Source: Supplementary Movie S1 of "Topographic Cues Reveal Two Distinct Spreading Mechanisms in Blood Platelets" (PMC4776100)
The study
The authors film isolated human blood platelets settling and spreading on fibrinogen-coated PDMS, either smooth or patterned with a square lattice of holes (2.8 µm wide, 1.1 µm apart, about 540 nm deep), and measure cell area, outline and protrusions over time.

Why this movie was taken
It is one of a pair of example movies, one platelet on a smooth and one on a structured substrate. The order in the text suggests this one is the smooth case, but neither the caption nor any label in the frames says so; treat the substrate as unsure. The platelet's plasma membrane is stained with CellMask DeepRed and shown in inverted grayscale, so darker means more dye; the substrate coating is not shown. Thrombin was added to trigger spreading, at 37 °C and 5% CO2. Single panel; images were recorded every 1.5 s; the printed clock (hh:mm:ss) runs from 00:00:00 to 00:16:57. Scale bar 5 µm.

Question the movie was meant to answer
How do the outline and area of a single platelet change over time on its substrate?

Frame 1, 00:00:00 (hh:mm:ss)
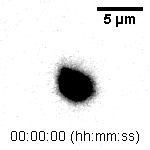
A human platelet, an anucleate fragment of a megakaryocyte, has just settled on fibrinogen and has barely begun to spread: its CellMask-stained body is compact, only about 4 µm across, with no broad thin sheet around it. In resting platelets, a marginal microtubule coil and a spectrin–actin skeleton hold a small disc, while membrane is kept in reserve in surface folds and the open canalicular system. Thrombin cleaves PAR1 and PAR4 receptors, which raises calcium, activates Rho-family GTPases and switches integrin αIIbβ3 to its high-affinity state. The integrin then grips fibrinogen, Arp2/3 and formins build actin for lamellipodia and filopodia, myosin II pulls inward, and the reserve membrane lets the surface in contact grow. This is how platelets cover and seal a damaged vessel wall.

The experiment asks how outline and area change as that machinery runs. The blunt corner on one side of the body could be a first protrusion or simply the shape in which the cell landed; one frame cannot decide. The dye signal is saturated, so internal membranes are hidden, and the faint fringe is probably out-of-focus light from a still-thick cell rather than lamella. Nothing here reveals whether the substrate is smooth or patterned.

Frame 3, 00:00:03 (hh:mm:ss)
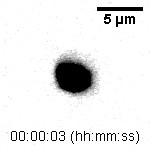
The platelet is not yet firmly anchored. In 3 s its whole body shifts by nearly 1 µm, and the side it moves away from withdraws along with the rest. That is roughly 0.3 µm/s, too fast for platelet crawling, so this is probably passive: a cell jiggling or rolling in the fluid, held at most by a few αIIbβ3–fibrinogen bonds that can still slip or pivot. Stage drift could add to the shift, as there is no fixed landmark, but would not explain the change in shape.

The outline also becomes rounder and the pointed corner flattens, so that corner was probably a tilted view of the body rather than an established protrusion, although rapid retraction is possible. The stained footprint does not grow and may be slightly smaller, so spreading has not visibly begun. The wider, uneven haze on two sides fits a raised or tilted cell better than a lamella. "Settled" in the first note was therefore too strong.

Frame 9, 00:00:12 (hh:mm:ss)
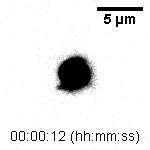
The platelet is probably becoming tethered and has put out what may be its first filopodium, though it has not started to spread. After a last shift of roughly 0.3 µm by 6 s, its body stays nearly in place, as expected if more αIIbβ3–fibrinogen bonds now hold it. The lopsided haze has narrowed as the outline becomes rounder, so the cell has probably tipped level, closer to the substrate.

By 9 s a small corner juts from the margin, and by 12 s it is a distinct spike, about half a micrometre long. Such a spike would fit formin-driven actin bundles pushing out the membrane, but a fold or edge turned into view is also possible. Its bearing around the body changes by roughly 25° in those 3 s, suggesting that the cell still pivots on its attachment, unless a second spike replaced the first. The dense area is unchanged and the blurred footprint shrinks by about a tenth as the haze narrows, with no clear lamellipodium.

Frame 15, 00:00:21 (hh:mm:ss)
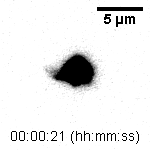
The platelet is changing shape before it spreads: the small spike has become a tapering protrusion that draws one side of the rounded body into a teardrop. Its reach beyond the round body grows from about 0.5 µm to roughly 1.5 µm in 9 s, about 0.1 µm/s, a plausible rate for actin polymerization pushing membrane outward. Steady lengthening makes the earlier fold or tilted edge less likely. The wide base suggests that cortex and cytoplasm move into it, rather than a bare filopodium alone.

The protrusion's far end stains faintly, so it is probably thin or lifted out of focus, and its bearing turns steadily by another 20–40°. That favours one swinging protrusion over replacement, perhaps probing before αIIbβ3 anchors it. The body also shifts by roughly 0.4 µm, so its tethering is still loose. The densely stained area hardly changes, and the margin's blunt corners are not yet a lamellipodium. Reshaping of the actin–spectrin cortex and marginal coil is likely but unseen.

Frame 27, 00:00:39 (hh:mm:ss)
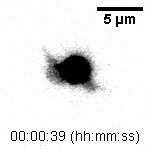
The platelet has begun to spread, putting out its first probable lamellipodium. The protrusion that drew the body into a teardrop pulls in its thick base by about 27 s, then a smaller dense point re-forms there, while a faint sheet fans out on that side and reaches about 1.5 µm beyond the body by 39 s. Its weak CellMask signal fits a thin fold of membrane, probably filled by Arp2/3-branched actin, and its steady widening makes out-of-focus haze less likely. A fine spike, probably a filopodium, rises from one corner of the sheet.

On the opposite side, a second protrusion appears abruptly by 24 s. It gains nearly 1 µm between 21 and 27 s, about 0.15 µm/s, then only a few tenths of a micrometre more by 39 s, so it starts as a burst and slows. It keeps its bearing while the first tip swings about 30°, so that swing is probably local rather than the whole cell pivoting. With the body now almost stationary, αIIbβ3 probably anchors it better. The dense body becomes slightly smaller even as total outline area grows by about a quarter; cytoplasm and reserve membrane may be redistributing outward.

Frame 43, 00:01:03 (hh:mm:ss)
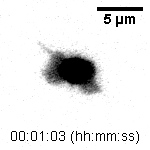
The platelet is now spreading from two opposite sides. Its first sheet widens and stains more strongly, reaching nearly 2 µm beyond the dense body, while the narrow second protrusion becomes a broad wedge. Branched Arp2/3 actin probably now fills in around both early protrusions, although the second gains little reach and its fine tip only flickers. The margins between them show no clear lamella, so spreading remains directional. In other platelets on fibrinogen, filopodia likewise come first and their conversion to lamellipodia stays partial unless thrombin or manganese boosts it (PMC7281675).

The filopodium extends quickly to about 48 s. Its tip then stays almost fixed, with roughly 2 µm still free, while the sheet creeps up its base by perhaps 0.2 µm. A tip that holds still suggests an αIIbβ3–fibrinogen foothold.

The dense body loses its last pointed corner by 48 s, then stretches into an oval roughly along the line between the sheets. Opposing traction could deform the cortex and marginal coil, but material thickening into the sheets would also extend the saturated region.

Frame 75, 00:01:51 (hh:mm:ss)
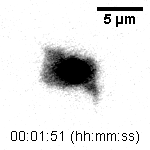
The platelet is filling in the ground between its early footholds rather than reaching much farther. The first sheet advances about 0.6 µm along the filopodium, whose tip stays near the same spot. This supports the foothold I proposed, with branched actin overtaking an anchored bundle. Over a micrometre of fine spike remains beyond the sheet, now faint, probably because focus softens from about 01:36.

Growth is not steady. By 01:27–01:30 the sheet's edge bows inward roughly half a micrometre between two corners that hold; it then refills steadily by about 0.8 µm to 01:51 and extends along the adjacent flank. Myosin II pulling on edges pinned by αIIbβ3 would give this concave arc, as would a local pause in actin assembly. The refill is gradual and continues long after the focus step, so it is more than blur.

The opposite wedge narrows into a tail that swings about 15–20° and lengthens by up to half a micrometre. Its broad margin was therefore probably not firmly attached. The dense body stays nearly in place, now with a slight thin rim on the flank above the tail.

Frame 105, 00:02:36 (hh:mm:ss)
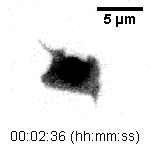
The platelet now holds itself by a few corners while membrane fills in or pulls back between them. The first sheet retreats by about 0.7 µm midway along its outer edge, leaving a deep arc between a fixed corner and the filopodium. About 2 µm of that filopodium is bare again, yet its tip stays within a few tenths of a micrometre. This strengthens the αIIbβ3 foothold idea and shows that the sheet's advance was reversible. Cortical tension, probably from myosin II, would draw such an arc. Most of the retreat comes before focus sharpens at 02:36, so the sharper view only exaggerates how sudden it looks.

Elsewhere the platelet gains ground. A thin sheet fills the concave flank between the first sheet and the tail by a few tenths of a micrometre, and the tail's side becomes a slightly broader lamella. The tail's tip stays put, so it has probably gripped since I called it poorly attached. The sharper view also shows that the upper flank is drawn in close to the dense body, between the first sheet and a short lobe on the tail side; haze from the thick body had hidden this, so when it formed is unclear. The dense body becomes shorter and rounder but keeps its area, so it gives no firm sign of flattening yet.

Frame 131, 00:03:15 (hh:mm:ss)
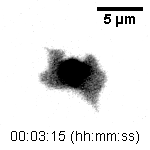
The platelet is shifting its growth to the tail side while its old filopodium shortens. From about 02:51 the filopodium's tip draws in by roughly half a micrometre, leaving about 1.5 µm of thin spike beyond a sheet corner that holds its place. Its tip has therefore probably slipped or its actin bundle has shortened; thinning or lifting of the tip could look similar. The αIIbβ3 foothold there seems less durable than I implied, though the spike survives.

The neighbouring arc hardly moves until a refill of about a quarter of a micrometre in the last few seconds. On the tail side, the lamella bulges out by about 0.5 µm into a new blunt corner, most of it between 02:54 and 03:06, and the tail's tip gains a similar distance, mostly after 03:00. The bulge's 0.035 µm/s is well below the early protrusions' 0.1 µm/s, plausible for branched actin pushing a broad, tethered edge. Beneath it, the flank between first sheet and tail becomes concave both because the tail grows past it and because its edge withdraws by about 0.3 µm after 03:06.

The sheets stain more weakly, possibly from thinning, but the abrupt early drop suggests focus contributes. The dense body shrinks slightly, and the upper flank still lacks a broad lamella.

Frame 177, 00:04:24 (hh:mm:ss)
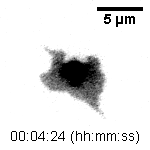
The platelet is filling the gap between its two main lobes and extending its tail. Its dense body stays compact through about 03:36, then tapers and shrinks from roughly 3.6 to 3.3 µm wide, while thin, stained lamella replaces its lower corners. Cytoplasm and reserve membrane probably move into the sheets, though slightly less out-of-focus light or dye bleaching could also shrink the saturated region.

The flank between the first sheet and tail stays concave until 04:12, then fills by about half a micrometre in 12 s. That is near 0.04 µm/s, consistent with a burst of branched actin across the arc. On the opposite side of the first sheet, the arc deepens slightly, so gain and loss coexist.

The tail's fine tip advances about half a micrometre by 03:36, shortens or fades around 03:54, then reaches about half a micrometre beyond its earlier position by 04:24. The tail's broader end follows by a similar distance, so this is net growth, probably an actin bundle leading with lamella behind. The old filopodium lengthens by only about 0.3 µm around 04:00 and then draws back, so it persists along its former bearing without regaining its full reach.

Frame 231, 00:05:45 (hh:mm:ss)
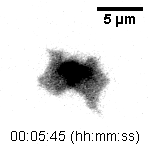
The platelet is redistributing its spread area rather than clearly enlarging it. The lamella bridging the first sheet and tail gives way in two steps. Its first-sheet side withdraws by about 0.3 µm between 04:48 and 05:00 and then refills; the main retreat comes between 05:24 and 05:48, about 0.7 µm at roughly 0.03 µm/s, leaving the edge almost at the dense body and the tail as a narrower arm. Myosin II tension between better-anchored corners would draw such an arc, as would local actin disassembly or membrane lifting from weakly bound fibrinogen.

Meanwhile the first sheet bulges by about 0.6 µm into a new lower lobe, mostly before 05:30, so this side protrudes first and the gap retracts after it. The sheet's outer arc partly refills, and the tail-side corner pushes out by about 0.4 µm and becomes more pointed.

The old filopodium draws in by about 0.6 µm and the tail's fine tip by nearly 1 µm between 04:51 and 05:00. Most of this comes before the focus clearly softens at 05:03, so retraction is likely, with softer focus hiding part of what remains. The dense body is sometimes wider than before, up to 3.9 µm, but its area stays within about a tenth, so this is a change of shape rather than a return of cytoplasm to the centre.

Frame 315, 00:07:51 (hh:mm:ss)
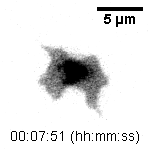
The platelet keeps its outer corners while its centre appears to flatten. The outer corner of the first sheet, the tail-side corner and the tail tip move little, so they are probably its better αIIbβ3 footholds. Between them the edges are mostly concave, as expected if myosin II tension is balanced by adhesion. The first sheet's outer arc fills briefly around 06:06, then deepens by about 0.4 µm by 06:51. The arc between first sheet and tail rises by another 0.3 µm or so as that sheet's lower lobe lengthens by about 0.5 µm, mostly before 07:09.

The old filopodium reaches out again by roughly 0.7 µm until about 07:15, then holds. It lengthens gradually while focus changes little, so this is more likely regrowth along the old bearing than a bundle coming back into view. Beside it, the upper flank gains about 0.3 µm of lamella.

The dense body narrows from about 3.9 to 2.9 µm, first on the tail side and then, by 07:30, on the first-sheet side, where lamella-like staining replaces it. Cytoplasm and reserve membrane may be moving outward again, although dye bleaching could also shrink the saturated region. Total spread area stays near 29 µm².

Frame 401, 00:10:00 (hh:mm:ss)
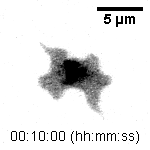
The platelet is becoming more star-shaped, with the edges between its corners drawing in while the corners hold or creep outward. The arc across its upper flank deepens by about half a micrometre between 08:06 and 08:36. On the tail side, lamella between the tail and the neighbouring corner first swells by about 0.5 µm around 08:45, then falls back by 09:03. By 10:00 notches on both sides have narrowed the tail-side corner into a blunt finger that reaches about 0.3 µm farther than at 07:51. The first sheet's outer arc deepens slightly, and the tail tapers while its tip and the filopodium advance by a few tenths of a micrometre.

The tail-side corner is visibly narrower than in the similarly sharp view at 08:36, so focus alone does not explain it. Probably myosin II tension is exceeding actin protrusion where few αIIbβ3 bonds resist it. If the substrate is patterned, missing support over holes could also bow the edges inward, but the frames cannot show this.

Spread area is steady or slightly smaller. The dense body narrows further to about 2.5 µm despite focus changes, so its earlier narrowing has lasted, consistent with a flatter centre, though fading dye would also shrink it.

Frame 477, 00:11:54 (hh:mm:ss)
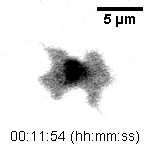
The platelet reverses part of its star-like narrowing by extending lamella on the tail side. The notch between the blunt finger and the short lobe beside the upper flank fills by roughly 0.3 µm in the first 18 s and 0.5 µm by 10:36, about 0.015 µm/s, consistent with renewed branched-actin growth. It partly reopens by 11:18 but is filled again by 11:54, leaving a broad margin. The finger was thus a transient shape, and I overstated contraction as prevailing.

The upper flank also fills, becoming almost straight by 10:36, then gives way by 11:18 to a notch nearer the short lobe that persists. Myosin II tension on a weakly attached edge could draw it back, as could local actin disassembly.

The fine processes are less steady than the corners. The tail's visible tip withdraws by about 0.4 µm, and the old filopodium shortens by about 0.7 µm around 11:00 and has largely regrown by 11:45. This suggests that their αIIbβ3 grip can slip, although softer focus may hide the finest ends. Spread area stays near 29 µm². The dense body becomes rounder and loses roughly a quarter of its area, again with bleaching as a possible contributor.

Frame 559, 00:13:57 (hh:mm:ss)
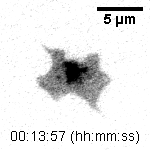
The platelet keeps trading lamella between neighbouring edges while its main corners largely hold. The first sheet's outer arc fills by about 0.7 µm by 12:36, then empties after 12:54 into a deep, smooth curve, as expected if myosin II tension draws a weakly bound edge between αIIbβ3 footholds. As it empties, the sheet's outer corner pushes out by about 0.4 µm into a point by 13:33, then gives back most of that gain by 13:43. On the tail side, the notch beside the short lobe reopens by about 12:36 and stays open, so the broad margin I described at 11:54 did not last.

The largest gain comes late: between 13:36 and 13:57, lamella fills the flank beside the tail by up to nearly 1 µm, about 0.04 µm/s, again fitting a branched-actin burst. This is the same flank that filled just before 04:24. The tail becomes shorter mainly because the sheet takes over its base.

The dense body shrinks to an irregular core with a prong toward the short lobe, probably reflecting further flattening, although dye fading could contribute. A dense punctum in the first sheet persists from 13:36; it could be an internalised vesicle, a membrane fold or open-canalicular membrane. Total spread area changes little.

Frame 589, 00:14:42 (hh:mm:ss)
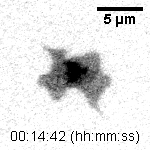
The platelet again trades lamella between flanks, filling its upper side while it gives up the gap between first sheet and tail. From about 14:18, thin lamella fills the notch between the dense body and the short lobe by roughly 0.4 µm, leaving an almost straight, sloping edge, probably as branched actin bridges two adhesive corners. Over much the same period the arc between first sheet and tail deepens by about 0.5 µm, partly undoing the gain seen at 13:57, so the tail stands out longer without its tip advancing much.

The first sheet's lower margin also bows in, leaving a blunt outer corner and a finger-like lower lobe. Myosin II tension on weakly bound edges would explain both arcs, as would local actin disassembly; the corners' persistence favours αIIbβ3 footholds there. Total area changes little.

The dense core keeps its prong. The punctum remains visible until at least 14:36, then blurs, probably through focus. The sheets' stronger staining comes with higher background noise, so it is not evidence of thickening.

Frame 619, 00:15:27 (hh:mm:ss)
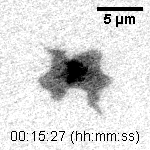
The platelet keeps pulling its edges into arcs between held corners, and this sharpens its outline; rising background makes any small area change unreadable. The gap between first sheet and tail broadens toward the tail by roughly 0.3 µm, and the tail's other flank also draws in slightly, so by 15:12 its wedge-shaped base has become a narrow arm. Its tip barely moves and the tail-side corner becomes more pointed, as expected if myosin II tension draws in weakly bound lamella between αIIbβ3 footholds; local actin disassembly would look similar.

The upper flank is less settled. A shallow notch reopens beside the short lobe by about 14:57, partly because the edge withdraws by some 0.15 µm and partly because the lobe itself pushes out by about 0.3 µm. The notch then refills past its earlier position, and by 15:27 this edge is fuller than at 14:42, probably because actin assembly there restarts.

The dense core's prong merges into a rounder body, but rising background could enlarge the saturated region. A dense spot near the earlier punctum's position is visible at 15:06, fitting a lasting internal membrane or fold, although its identity remains open.

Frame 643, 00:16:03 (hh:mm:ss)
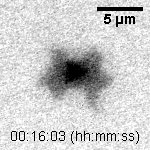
The platelet largely holds its star shape, with its last clear change on the upper flank. Lamella that sloped up to the short lobe at 15:27 holds until about 15:36, then thins back by about 0.5 µm by 15:54, leaving the lobe a narrower finger while its tip holds. The refill at 15:27 therefore lasted well under a minute. This edge probably alternates between actin-driven filling and withdrawal, by myosin II pulling or actin disassembly, because few αIIbβ3 bonds secure it between corners.

The other main corners, the tail and the old filopodium barely move through 15:57, consistent with lasting fibrinogen footholds and adhesion roughly balancing tension. A dense patch beside the core in the first sheet is again visible around 15:39–15:45, which supports a persistent internal membrane or fold.

At 16:03 every margin softens together, so the fading of the tail and filopodium is a focus loss, not evidence of retraction. Total area shows no trend that can be separated from the rising background.

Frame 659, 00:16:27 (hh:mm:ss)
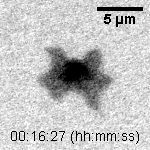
The platelet refills the flank beside its tail while the rest of its star shape holds. Between about 16:00 and 16:12, lamella advances from the tail's base into the gap toward the first sheet by up to about 0.9 µm, averaging roughly 0.07 µm/s, turning the narrow arm back into a wedge and the gap from a flat-topped arc into a V. The wedge is still there at 16:27 in sharp frames, so the focus loss at 16:03 does not explain it. This is the flank that filled before 04:24 and again before 13:57, so branched actin probably keeps restarting there, with the tail's αIIbβ3 foothold giving the new membrane something to follow.

As focus returns by 16:06, the old filopodium and the tail's fine tip reappear along their former bearings, so both survived and probably keep fibrinogen footholds. Their thinnest ends flicker too much between frames to show retraction.

The short lobe remains a finger, and the upper flank stays drawn in almost to the dense core without refilling over these 24 s, perhaps because actin assembly is pausing there or myosin II tension is holding the edge back.

The dense core looks rounder and slightly wider, but rising background enlarges the saturated region, so it is weak evidence for cytoplasm returning to the centre.

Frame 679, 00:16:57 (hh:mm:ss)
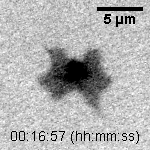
The platelet ends the recording as a star, with no net movement of its main corners over these 30 s. The tail's fine end and the old filopodium flicker but persist along the same bearings, consistent with lasting αIIbβ3–fibrinogen footholds. The upper flank stays drawn in, now for about a minute, so tension or slowed actin assembly probably holds it there. The wedge that refilled beside the tail also stays, leaving the gap V-shaped. The sheets' darker staining comes with a darker background, so it does not show thickening.

Over the whole movie, the platelet went from a compact body about 4 µm across to a star about 8 µm between its side corners and nearly 9 µm along its longest diagonal. About four-fifths of the area gain came within the first 2 minutes, and nearly all by 5 minutes; afterwards the platelet mainly traded lamella between neighbouring edges. That fits an adhesion–contraction balance, although actin, myosin and integrin were not imaged. The outline alone cannot reveal whether the substrate was smooth or patterned.

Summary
A human platelet spreads when thrombin signalling activates αIIbβ3 to grip fibrinogen. Actin pushes the membrane outward, myosin II pulls it in, and reserve membrane feeds the growing surface. Only membrane was imaged, so these molecular roles come from other work. In other platelets on fibrinogen, filopodia come first and convert only partly to lamellipodia unless thrombin or manganese helps (PMC7281675), and contractile actomyosin bundles form within minutes (PMC10465724).

The platelet began compact, about 4 µm across, and shifted loosely for several seconds. A protrusion then grew at about 0.1 µm/s and swung around the body. By 00:39 a thin sheet had opened on one side and a second protrusion on the opposite side, and by 01:03 both had widened. Around a few corners, lamella then filled and retreated repeatedly. About four-fifths of the area gain came in the first 2 minutes and nearly all by 5. The dense centre shrank from about 02:40 to 14:00, consistent with flattening and outward redistribution, though the sheets' signal faded too, so bleaching may contribute. After 5 minutes the platelet mainly traded lamella between edges while most corners held. It ended as a star about 8 µm wide between its side corners, as expected if adhesion and tension roughly balance.

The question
The outline changed from a rounded body to a concave star. Spread area, traced at the faint edge, rose from about 15 µm² at 00:15 to about 26 µm² by 02:00 and 29 µm² by 05:00, then stayed flat within a few per cent until rising background made it unreliable after about 14:00. Growth was directional and reversible: sheets opened on opposite sides, and edges between corners advanced or withdrew by up to about 1 µm, while corners usually moved half that or less. Compare 00:15, 02:00 and 05:45 for growth; compare 05:45, 10:00 and 13:57 for the plateau.

The movie answers the question clearly for outline and well for area until about 14:00. It cannot show a substrate effect alone, but its partner, Movie S2, gives a contrast. That platelet reaches about 45–50 µm² and stays nearly convex, filling 95–97% of its convex hull, against 76–80% here from about 08:00. A platelet filmed over visible holes in Movie S3 has stable arcs over holes between corners on the ridges, much like this one, although the platelet in Movie S4 covers its holes and stays convex. So this movie could be the structured case rather than the smooth one; one cell per movie cannot settle it.

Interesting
1. The main corners persist for minutes while lamella between them comes and goes. The flank beside the tail filled by 0.5–0.9 µm within about 20 s at 04:12, 13:36 and 16:00, and withdrew after the first two. The platelet may commit early to a few adhesions that set its final shape, with actin restarting at preferred edges. I am fairly confident of the pattern, less of the cause. Imaging integrin or talin with actin, and adding blebbistatin, would test it: arcs should relax if myosin shapes them.

2. The old filopodium shortens and regrows along one bearing, and a sheet advances along it, then retreats. It drew in by about 0.6 µm just before a focus change at 05:03 and regrew by 07:15, so not all its losses are focus. It may be a lasting track that guides lamella. I am moderately confident. TIRF of labelled actin would separate regrowth from a bundle that lifts.

3. The three lasting arcs resemble those over holes in Movie S3. Holes could be setting where edges stall, but platelets can bridge non-adhesive gaps of 4–5 µm (PMC3197646), wider than these holes. A square lattice with the 3.9 µm repeat fits the outline no better than repeats of 4.5–5 µm, so corner spacing is not evidence by itself; confidence is low. Overlaying the fibrinogen image and comparing arc positions across many cells on both substrates would decide.

